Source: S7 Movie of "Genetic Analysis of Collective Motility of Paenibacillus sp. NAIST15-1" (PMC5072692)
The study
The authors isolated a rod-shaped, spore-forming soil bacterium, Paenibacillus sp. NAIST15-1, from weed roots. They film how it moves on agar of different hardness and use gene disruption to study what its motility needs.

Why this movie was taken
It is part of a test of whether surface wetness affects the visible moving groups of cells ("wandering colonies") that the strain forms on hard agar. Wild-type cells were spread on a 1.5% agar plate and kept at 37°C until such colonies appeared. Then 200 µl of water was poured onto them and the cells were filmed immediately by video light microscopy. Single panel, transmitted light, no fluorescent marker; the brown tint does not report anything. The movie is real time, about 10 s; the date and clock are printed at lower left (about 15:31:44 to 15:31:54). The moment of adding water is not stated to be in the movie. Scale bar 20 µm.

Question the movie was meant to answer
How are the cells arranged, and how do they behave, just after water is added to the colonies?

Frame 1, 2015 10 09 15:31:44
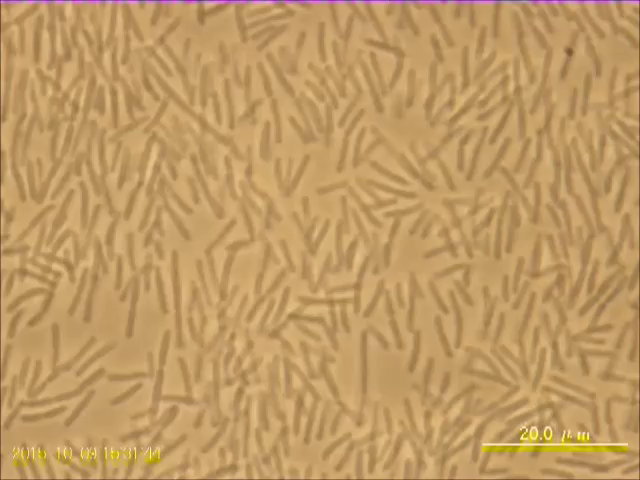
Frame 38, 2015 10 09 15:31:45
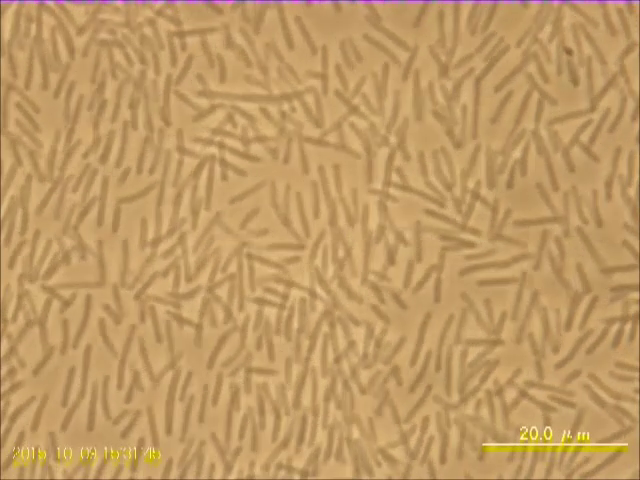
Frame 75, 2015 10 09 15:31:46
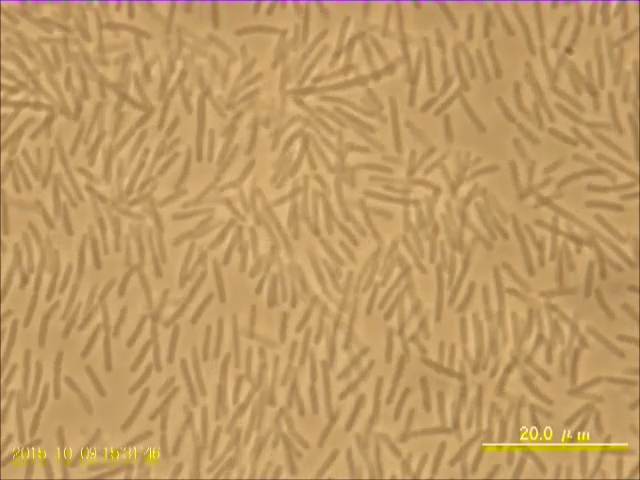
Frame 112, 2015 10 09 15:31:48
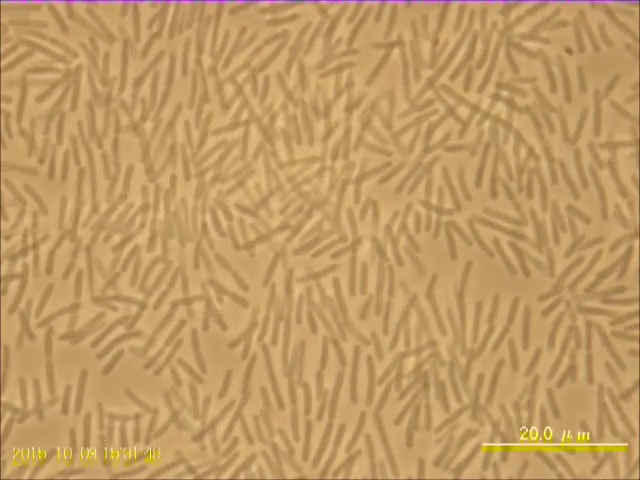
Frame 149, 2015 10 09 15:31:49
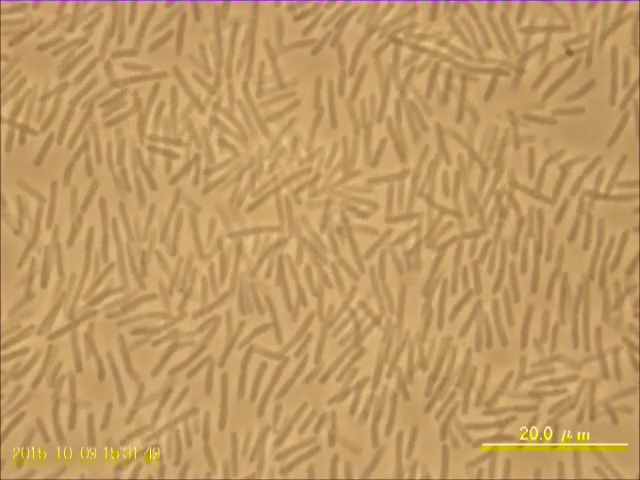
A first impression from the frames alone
Swimming slows to about half within 10 s while crowding hardly changes. The earlier notes estimate typical local speed at about 12 µm/s in the first second and about 6 µm/s in the last, falling steadily, and the contact sheets show no matching rise in packing. Neighbour exchange also slows: early rafts and gaps are replaced within a few tenths of a second, whereas the late gap and V-shaped fan last about 1 to 1.5 s. Jamming is therefore a weak explanation. Inference: motor output may fall (oxygen depletion in a dense film, cooling, osmotic shock from plain water diluting ions needed by the motors), cells may be settling closer to the agar where drag is higher, or a disturbance from pouring may be dying away. The notes report no such slowing in the flooded cmoA mutant of movie S4, so flooding alone may not always produce it. One field and an unknown delay after pouring limit this.

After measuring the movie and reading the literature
In one film, flooded bacteria slow by 40%
In the single ten-second film of wild-type soil bacteria just after flooding with water, swimming across nearly the whole field loses about 40-45% of its typical speed, while the one flooded mutant film shows almost no loss; the cause was not tested.

Three tests that would identify the cause cannot be run here: there is no second flooded wild-type film, no passive tracer and no oxygen or temperature record. What follows is a firm measurement in 1 of 1 such films, with an untested mechanism.

Just after flooding, wild-type Paenibacillus cells from wandering colonies swim singly and in shifting rafts. The first reader noticed that the swimming loses pace, and it does. Median local speed falls in every successive tenth of the movie, from 9.8 to 5.3 µm/s; the memory time of the image lengthens from 60 to 96 ms; tracked rods go from 11.9 (68 steps) to 6.3 µm/s (254 steps). The loss is 40-45%.

The clock runs evenly. Late frames taken two apart reproduce the early speed, so the method is calibrated. Drift is small and crowding does not rise, so jamming is a poor explanation. From the 25th to the 95th percentile, block-matched speed shrinks by nearly one factor, and 12 of 12 correlation tiles slow. This suggests a shared cause. Some results cut against uniformity: one of nine block-matched regions barely slows (8.7 to 8.2 µm/s), the fastest tracked rods lose only a quarter, and nearly stopped steps become somewhat commoner.

The one flooded cmoA mutant film, made some 37 minutes earlier by the clock, declines only slightly, 9.1 to 8.2 µm/s. Water and imaging therefore need not halve speed, but with one film per strain and unknown delays, genotype cannot be credited. The unflooded 0.6% agar films speed up and then slow by about 30% late on, so single fields do fluctuate, though not as steadily or as far.

I lean towards falling ion-motive force, perhaps from oxygen running out in a dense film, at about 40%. Motor speed follows that force, but nobody measured oxygen and no coverslip is mentioned. Ion dilution is a reasonable rival, since a relative's motor needs Ca2+ or Mg2+ and the authors group their MotB with it; the nearly steady mutant argues against a general water effect. A fading disturbance from pouring also remains, because early cells are aligned and a weak drift along that axis dies away.

The paper says only that colonies disassemble and individual cells move randomly in water, and Fig 9 is at plate scale. The nearest opened report, gradual slowing in Magnetospirillum, is about twenty times slower. The event is of a known kind; repeated, timed flooding of both strains with beads and oxygen control would settle it.

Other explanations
1. Dilution of coupling ions or hypo-osmotic shock by water, about 15%. For: the source places MotB with the Paenibacillus stators suggested to use Ca2+ or Mg2+; TCA20 needs divalent cations to swim (PMC4726428). Against: S4 got the same volume and hardly slowed; MotCD is classed as H+-type. Differing delays after pouring could rescue it. Untested.
2. Dying hydrodynamic disturbance, about 15%. For: early cells are aligned with the image vertical (order 0.61), a weak vertical drift fades (-1.7 to -0.5 µm/s), motion is anisotropic early (rms 7.4 across, 12.2 along) and less so late (5.3, 7.0). Against: mean flow is 10-15% of rms; velocities are uncorrelated beyond about 9 µm. No passive tracer, so not excluded.
3. Ordinary fluctuation of a single field, about 7%. For: S5 and S6 rise and fall over 10 s. Against: the decline here is steady in every tenth and larger.
4. Focal drift or settling nearer a surface, about 8%. For: contrast falls late. Against: speed falls throughout while contrast rises and then falls.
5. Cooling after 37°C, about 8%. Against: 10 s is short and S4 should cool likewise. No temperature record.
6. Light damage, about 5%. For: gradual slowing in bright blue light in Magnetospirillum (PMC6817740), about twenty times slower. Against: S4 nearly flat, although its background level differs (134 against 149), so equal illumination is not known.
Remaining about 2%: unlisted.
Jamming by rising density is contradicted. Playback change is excluded by the clock. Block-matching bias alone is unlikely.

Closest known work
Nearest: PMC6817740 (passages read): Magnetospirillum hold constant velocity, then slow gradually at 25 nm/s2, attributed mainly to light. Same: gradual slowing under observation. Differs: isolated cells, minutes, about 20-fold slower.
PMC8112864 (passages read): Enterobacter swarm given a 50 µl water drop forms rafts, filmed after flow stabilised. Same manipulation; no slowing in the passages read.
PMC4726428 (passages read): TCA20 swimming needs Ca2+/Mg2+; steady-state measurements, no flooding time course.
PMC8076557 (passages read): review, motor speed proportional to ion-motive force.
PMC6203773 (passages read): dense B. subtilis exposed to air, which it says increases motility; no decay curve.
PMC6092124 (passages read): sealed E. coli; nothing on decay found.
That oxygen exhaustion slows dense suspensions is general knowledge to me; my searches retrieved no open paper testing it on this time scale.
Left as new: only the quantified 10 s decline in one flooded Paenibacillus film.

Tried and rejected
Time-warped playback and repeated frames (clock even; repeats left out of speed measures). Overall drift (too small). Contrast loss as the cause of lower frame change (normalised correlation still slows). Block-matching bias (two-frame control and rod tracking agree in direction and size). Jamming (packing does not rise). A growing stuck fraction as the sole cause (most quantiles scale alike), though a contribution remains possible. Rod tracking in S4 gave only 3-25 steps per tenth, mainly slow objects, and is not used as a control. S2 failed at full size and was rerun at half size by frame change only.

